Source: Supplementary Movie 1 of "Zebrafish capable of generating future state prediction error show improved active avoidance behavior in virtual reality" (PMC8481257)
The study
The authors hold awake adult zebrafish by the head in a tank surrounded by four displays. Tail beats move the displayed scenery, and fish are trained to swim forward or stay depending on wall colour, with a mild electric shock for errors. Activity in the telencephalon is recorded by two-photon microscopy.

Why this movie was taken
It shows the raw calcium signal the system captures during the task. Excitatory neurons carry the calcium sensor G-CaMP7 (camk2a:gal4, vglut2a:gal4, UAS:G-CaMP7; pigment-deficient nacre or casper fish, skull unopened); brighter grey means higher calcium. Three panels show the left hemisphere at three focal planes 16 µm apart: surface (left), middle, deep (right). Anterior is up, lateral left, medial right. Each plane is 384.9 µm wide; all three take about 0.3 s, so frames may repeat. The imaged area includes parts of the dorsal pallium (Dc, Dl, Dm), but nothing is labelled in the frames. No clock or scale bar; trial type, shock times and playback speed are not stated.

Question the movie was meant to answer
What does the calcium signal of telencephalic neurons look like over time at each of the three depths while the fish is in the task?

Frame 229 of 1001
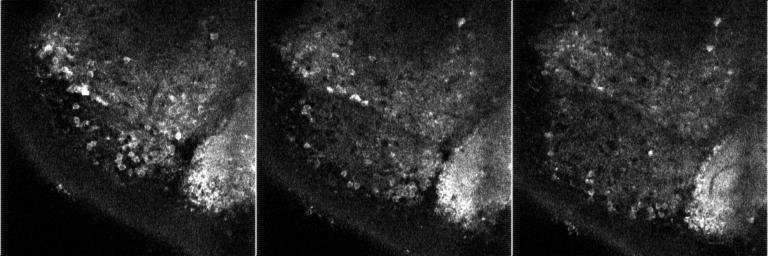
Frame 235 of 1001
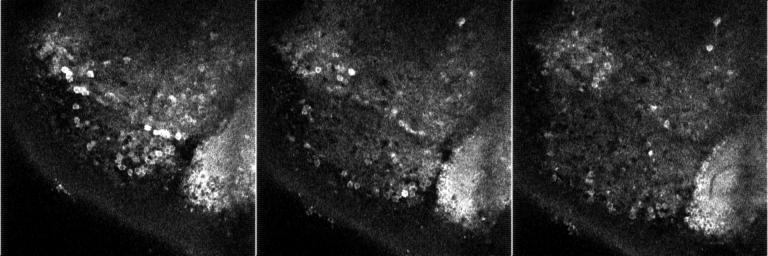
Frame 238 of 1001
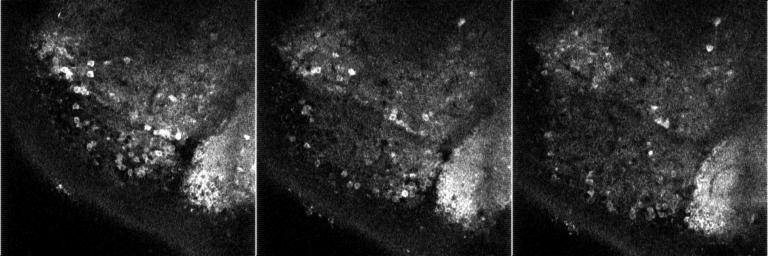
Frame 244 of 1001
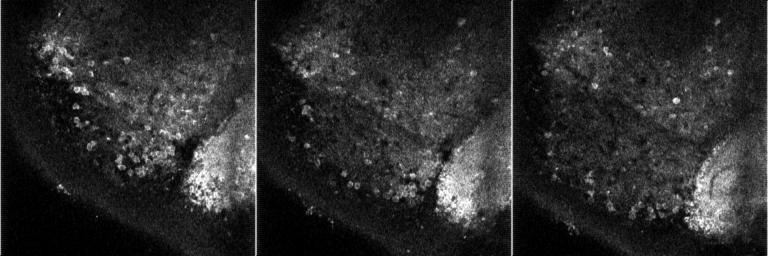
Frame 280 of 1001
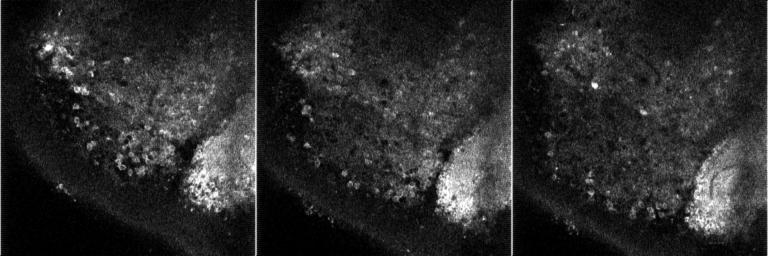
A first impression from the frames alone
Two nearly exclusive neuron sets follow two levels of stray light and fire in succession when the light steps midway. Seen: at the shallower light drop the burst set fires, and at the lower level the anterolateral and border deep cells fire. Near 779-799 the light falls in two steps and one set hands over to the other within the episode. That switch argues that each set follows the current cue or state rather than being fixed once at trial onset. Background: wall colour instructs swim or stay. Inference: the sets represent the danger/go state and the other colour, which could be the goal or stay state. If so, reaching the goal would put the pallium in the same state as starting a stay trial. Colour, rule, outcome and movement remain confounded.

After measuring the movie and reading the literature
Separate fish brain cells follow blue and red
In one awake zebrafish, a small group of forebrain cells fires at what is probably the blue wall and a few others at what is probably the red one, and in the single trial where the colour seems to change midway the first group hands over to the second, as the source paper already describes.

The observation holds with limits. The movie has no log of colour, swimming or shock, so what the cells encode cannot be tested here.

Outside the brain the image darkens to two non-overlapping levels, nine shallow and nine deep episodes, plus one that changes midway. With labels taken from light alone and cells chosen on the other episodes, activity predicted the level in 18 of 18 held-out episodes; none of 300 label shuffles did. Responses are cell-shaped and tens of grey levels high, against light steps below one level, so stray light cannot fake them. The burst set is about a dozen loci. The deep set is a handful, and by ROI count it did not beat shuffling. 'Nearly exclusive' is too strong: two of four tracked deep cells also fired in the first shallow episode, and two reached 0.70-0.81 in white light. A third group is bright in white and falls at both levels.

The handover is one event. From 779 the light is shallow for about two kept frames, only one of them clearly diagnostic. Eight of nine burst cells fire and fall; two of four deep cells rise clearly, two weakly. The main deep cell rises about six frames after the deep level begins, against zero to four in nine direct deep episodes. So it does not simply track the light.

The likeliest reading is ordinary for this task: blue, then red on reaching the goal. Movie 3 shows that order. But the image jitters in ten of ten shallow-first episodes and in none of nine deep ones, and in 779 the jitter subsides just as the sets change over. Movement therefore remains a serious rival for the burst set, although several of its cells outlast the early pulse. Danger, goal and rule are untested.

The source paper already reports the central point: an ensemble that rises at blue and falls at the goal, and one active both on reaching the red goal and at red NOGO onset. Figs 2f, 4b and 4f plot the succession, with a delayed red rise in 4b. The inference that the goal resembles starting a stay trial is the paper's own finding.

One loose end remains: a few deep cells respond from their first episode, whereas the paper finds its red ensemble silent in adaptation. The session is unknown, I matched it to no plotted fish, and these cells are not purely deep-responsive. The finding is real in one fish, already reported, and of low interest.

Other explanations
1. Movement or arousal drives the burst set (about 0.3 as main driver). For: jitter in 10 of 10 shallow-first and 0 of 9 deep episodes, complete confounding; in 779 firing falls as movement ends. Against: (172,97) and others stay high to the episode's end after the early pulse. It does not explain the deep cells, unless they mark being still; but white periods are equally still and seldom drive them.
2. Learned value rather than colour perception (about 0.3). For: the paper reports such ensembles and their reversal. Against: both sets respond in the first episode of their level and at most 1 of 10 shallow-first episodes shows goal entry. Not decidable here.
3. Brightness rather than hue (about 0.1). For: both levels are darker in the detector's band. Against: opposite sets, not one graded response.
4. Stray-light or display artefact (under 0.02). Light steps are 0.2-0.6 grey levels; responses are tens of levels, cell-shaped, with different cells at each level.
5. Fixed post-onset sequence (about 0.05). Against: in ordinary shallow episodes the burst lasts and the deep set does not follow; in 779 it collapses midway.
6. Chance ordering in one episode (about 0.05). Episode 779 was left out of training, yet the decoder goes shallow then deep, but N is 1.

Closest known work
PMC8481257 (opened; the source and the nearest known paper). Same: task, region, colours, separate blue and red ensembles, and their succession when a GO fish reaches the red goal. Differs: NMF ensembles with logged colour in 32 fish, against single cells in one movie with colour inferred from stray light. Left as new: only the single-cell view and the possible early red tuning, both small. PMC11573742 (not opened; abstract only): adult zebrafish virtual reality with maze-like learning, a related method. Three searches gave no closer paper; no other paper was opened.

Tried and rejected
Repeated frames and drift: none that explains it. Stray-light contamination: too small. ROI-count permutation: burst set passes, deep set fails. The first separation and decoder used cells chosen with the test episodes included; replaced by a nested test, which held at 18 of 18. Strict exclusivity: rejected for (82,86) and (79,84), which fired in early shallow episodes. Matching episode order to the plotted fish: no match by eye. Regular end-of-trial shock jolts: late jolts in some shallow episodes such as 479 but not all; shock status undecided.

